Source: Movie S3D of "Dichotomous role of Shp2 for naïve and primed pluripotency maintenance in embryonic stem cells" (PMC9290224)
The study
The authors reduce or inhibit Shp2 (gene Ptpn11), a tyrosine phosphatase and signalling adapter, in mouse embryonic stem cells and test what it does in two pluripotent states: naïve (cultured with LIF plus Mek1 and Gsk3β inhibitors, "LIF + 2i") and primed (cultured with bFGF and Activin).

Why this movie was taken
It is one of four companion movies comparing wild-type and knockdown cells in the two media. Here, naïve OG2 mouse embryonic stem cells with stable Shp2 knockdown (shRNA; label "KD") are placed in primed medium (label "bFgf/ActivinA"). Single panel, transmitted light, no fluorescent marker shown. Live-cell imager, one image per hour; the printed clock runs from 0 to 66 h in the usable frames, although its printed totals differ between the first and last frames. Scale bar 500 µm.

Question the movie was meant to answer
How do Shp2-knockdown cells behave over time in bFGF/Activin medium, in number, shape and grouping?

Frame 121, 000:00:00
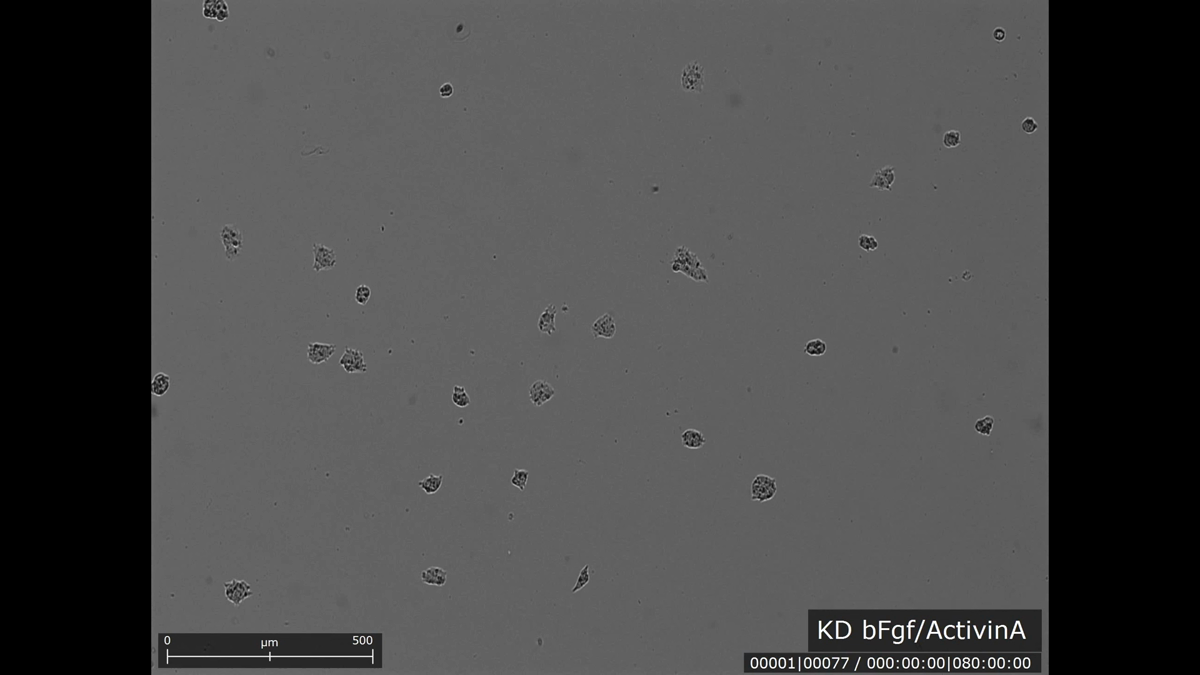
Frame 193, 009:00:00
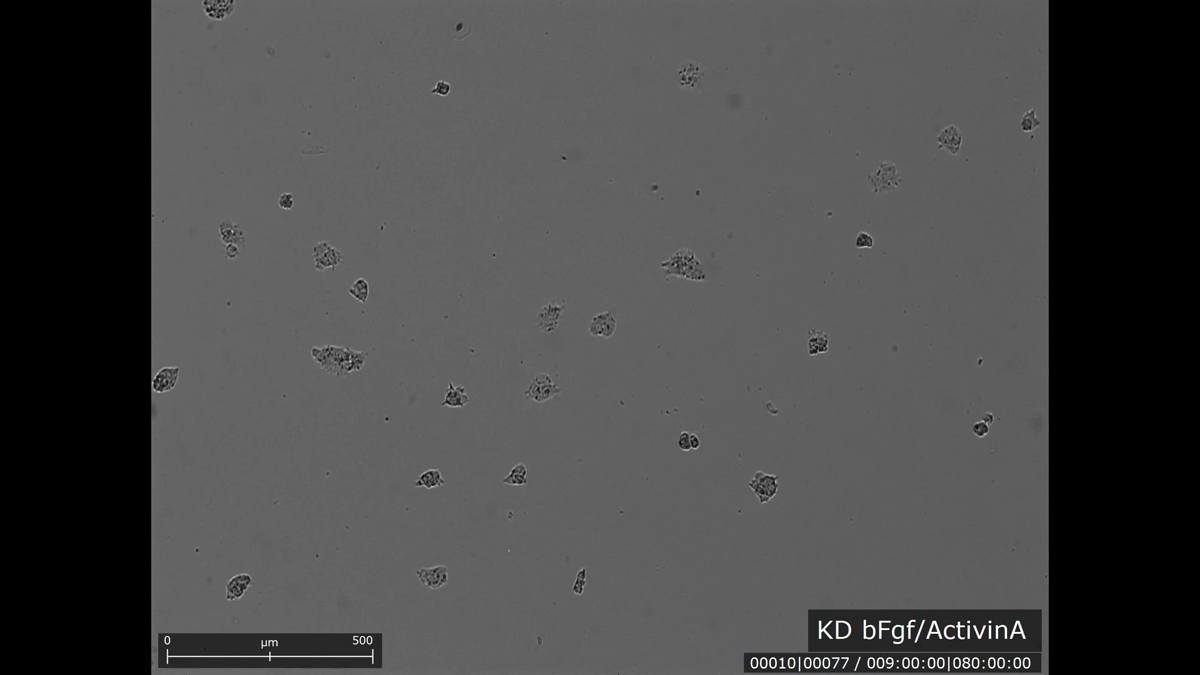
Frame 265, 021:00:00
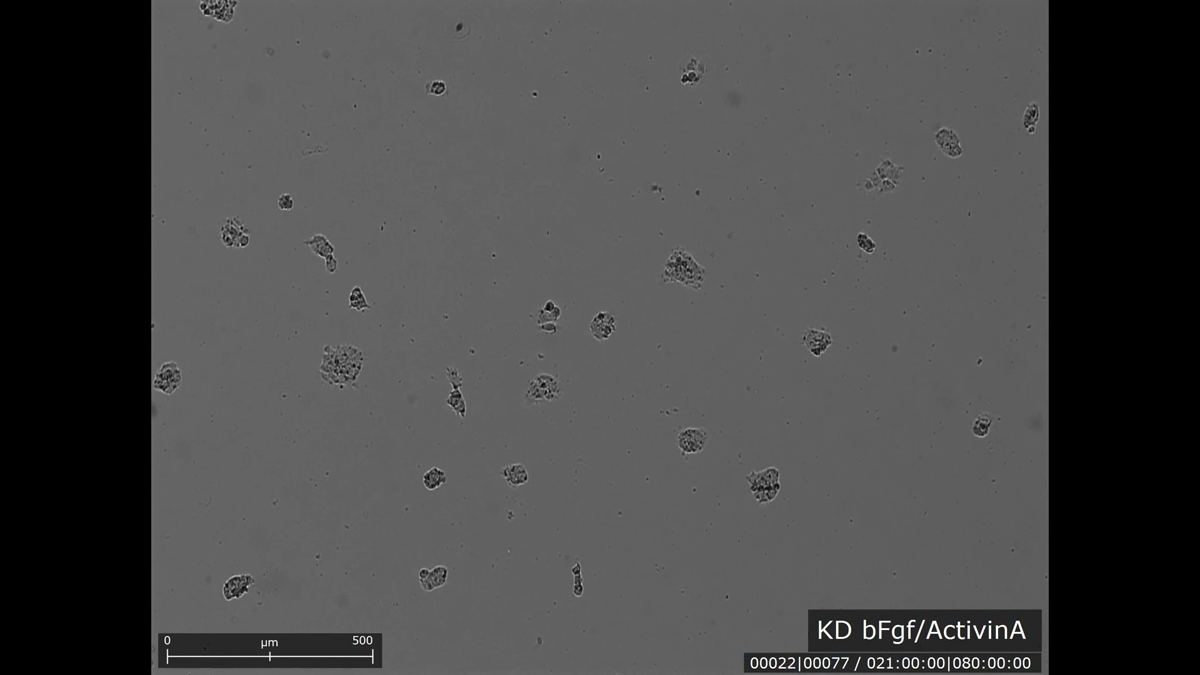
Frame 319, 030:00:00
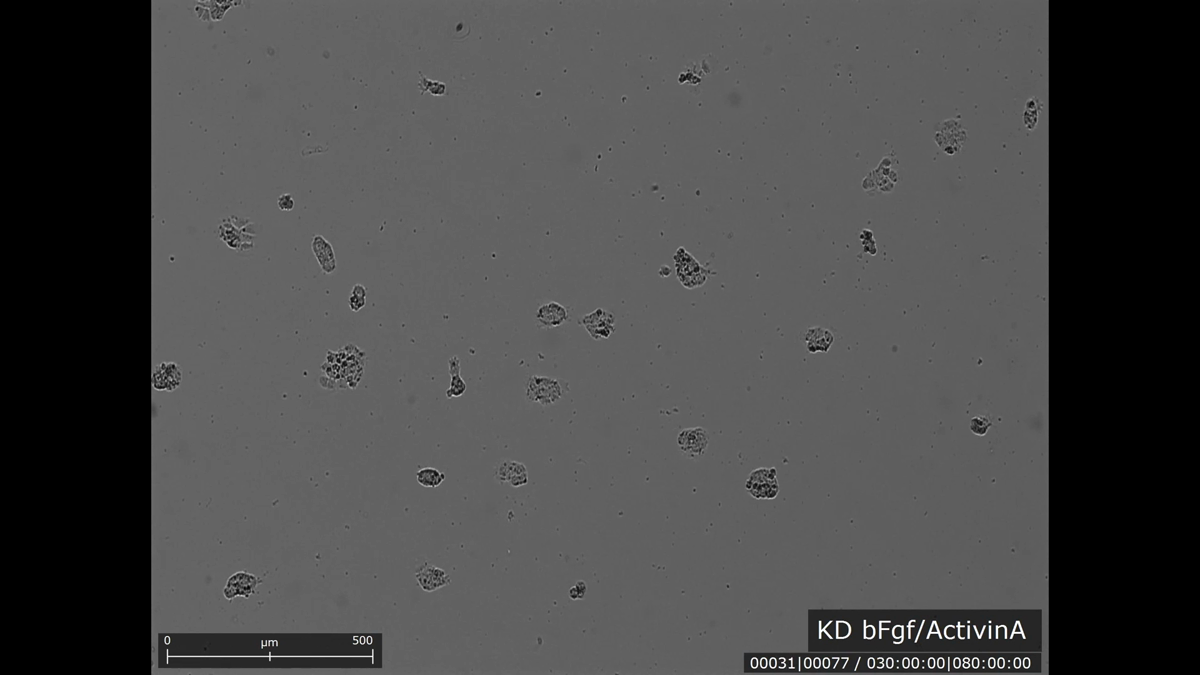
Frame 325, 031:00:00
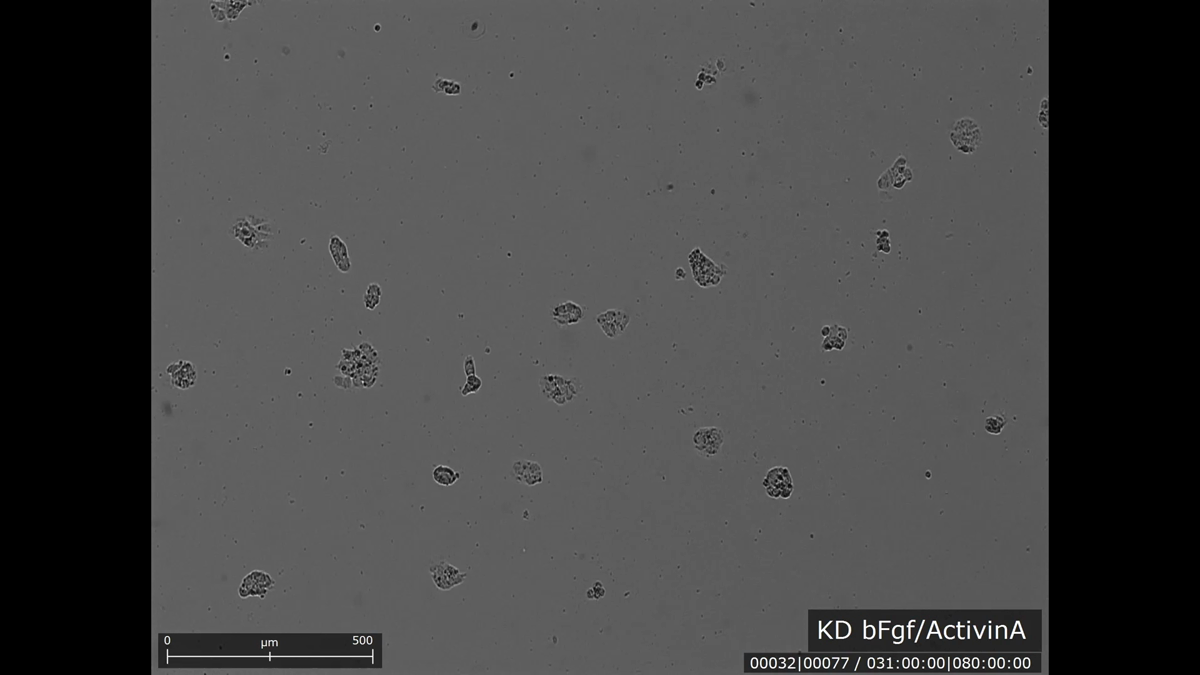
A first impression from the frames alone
Outgrowth fails in primed medium although the knockdown cells survive, attach and stay active. Seen: about the same number of isolated sites persists through the movie. Covered area only about doubles over 0–55 h by my notes, against about eightfold for wild type in the same medium and about 4.6-fold for knockdown in LIF + 2i. Most colonies end as small lobed clusters, not flat sheets. Established: Shp2 helps relay FGF receptor signals to Ras–Erk, and cells leaving the naïve state need Erk. Inference: the shortfall is specific to the combination of low Shp2 and dependence on FGF, and could be slow cycling, death balancing division, or tighter packing. Area cannot tell these apart.

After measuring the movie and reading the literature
Shp2-depleted stem cells stall in primed medium
In the one filmed field, mouse stem cells with little Shp2 kept cells at all 20 tracked sites in FGF/Activin medium but only doubled the area they cover, against about sevenfold for normal cells; the authors already report and count this failure, and the clumps tend to become still and lose material late rather than staying active.

What cannot be tested comes first: the movie has no nuclear, death or cell-cycle marker, each condition is one field, and the supplementary figure on primed-cell knockdown was not supplied. Survival, division and cause are therefore not seen.

What is seen: mouse stem cells with little Shp2, in bFGF/Activin, doubled their covered area in 55 h and fell back to 1.7-fold by 66 h. With the same segmentation, wild type in that medium gained about sevenfold, knockdown in LIF + 2i over fivefold, and wild type in LIF + 2i over tenfold (20, 19, 13 and 17 sites). All 20 of 20 tracked knockdown sites still held cell material at 65 h. In the one other knockdown-in-primed movie, green-only area fell beside expanding wild type, and it grew in LIF + 2i.

Area needs care. Wild-type cells in primed medium scatter as spindly cells, not flat sheets, which inflates their area. Knockdown colonies are also smaller than wild type in LIF + 2i, so nearly half of the shortfall in area doublings is not specific to primed medium. The paper's cell counts settle it: knockdown is not below wild type in LIF + 2i, but well below in bFGF/Activin at day 4. By eye, its count rises about tenfold by day 2, close to wild type, then peaks at day 3 and falls. So the failure is late, which speaks against an early arrest.

'Stay active' is doubtful. A disturbance at 55-56 h removed about 14% of area in both knockdown movies; in LIF + 2i it regrew, in primed medium it did not. Colony interiors became stiller from hour to hour in 15 of 18 knockdown sites in primed medium, against 3 of 8 wild-type and 5 of 11 knockdown LIF + 2i sites. Against this, size-matched late wild-type objects reach 0.55 where knockdown reaches 0.73, so rounding and size explain part.

Best explanation, inferred: low Shp2 weakens FGF-to-Erk relay, giving too little net growth and late loss. Lower phospho-Erk is in Fig 3D. But the media differ in serum, LIF and inhibitors, the line is one picked colony, no rescue is described in the Methods read, and the inhibitor plot in Fig 5K is weak support, since untreated cells there do not grow either.

The paper states and plots the result, citing this movie. Earlier Shp2-null stem cells already showed slower proliferation and blunted Erk. What remains is site retention and a partial stilling, from one field: low interest.

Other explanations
(1) Late death or detachment offsetting division, ~60% as a substantial contributor. For: early counts close to WT then a fall from day 3 to day 4, no regrowth after 56 h, rounding. Against: 20 of 20 sites keep signal; no death dye. 
(2) Slow cycling or cell-cycle exit, ~45% as a contributor; not exclusive of (1). For: area plateau with sites kept; Shp2 loss in muscle stem cells causes cycle exit mostly without more apoptosis. Against: late loss of material. 
(3) Only tighter packing, <5%: contradicted by counts. 
(4) Less spreading, scatter or adhesion, ~60% as contributor to the size of the area gap: WT scatter inflates WT area; cannot alone explain the count gap unless detached cells went uncounted. 
(5) Clone or off-target effect, ~20%. The line grows well in 2i, against; but the inhibitor evidence is weaker than the text suggests: in Fig 5K, iShp2 lowers the RFP slope in bFGF/Activin (-0.0028 to -0.0161) but not the GFP slope (-0.0035 to -0.0037), and untreated cells there do not grow either. Inhibitor movies were not opened. 
(6) Imaging artefact, <5%: contrast change between the clocks and a ~14 px jump exist, but comparison is after the splice, drift was corrected, and the same segmentation finds growth in three companions.

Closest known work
Nearest: PMC9290224 (opened), the source paper: same cells, movie and claim, with counts. Left over: per-site retention (20 of 20) and a partial rise in stillness. 
PMC2655646 (opened, passages): Shp2-null mouse ESCs proliferate less with similar survival, form dense smooth colonies and have blunted pErk to LIF, BMP4 and bFGF; Shp2-knockdown hESCs have lower pErk to bFGF. Same pathway; the passages read do not show Shp2-null mESCs in bFGF/Activin. 
PMC5441871 (opened, passages): Ptpn11 loss drives muscle stem cells out of cycle with less sustained Erk, mostly without more apoptosis. Same gene, other cell type. 
PMC3628700 (opened, passages): Erk2-null ESCs have reduced Erk output to FGF2; no growth in primed medium in the passages read. 
PMC11272557 and PMC4197944 (not opened, abstracts only): ERK1/2 dispensable for mouse ESC survival and self-renewal; primed cells have a low apoptotic threshold set through BIM.

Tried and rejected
First segmentation rejected: frame-to-clock offset and debris counted as cells; redone in a check. Site fate in a check was not drift-corrected; redone with hourly drift correction in a check (20 of 20). Stillness: whole-field correlation, then registration with lags of 1, 3 and 6 h, per-colony registration with a rotated null, then per-site counts and size matching; the last weakened it. Early co-culture frames not used: dim red makes WT look green, objects fall from 17 to 6. Inhibitor evidence checked in Fig 5K and downgraded. Fig S3 could not be opened. Literature: eight of ten searches.

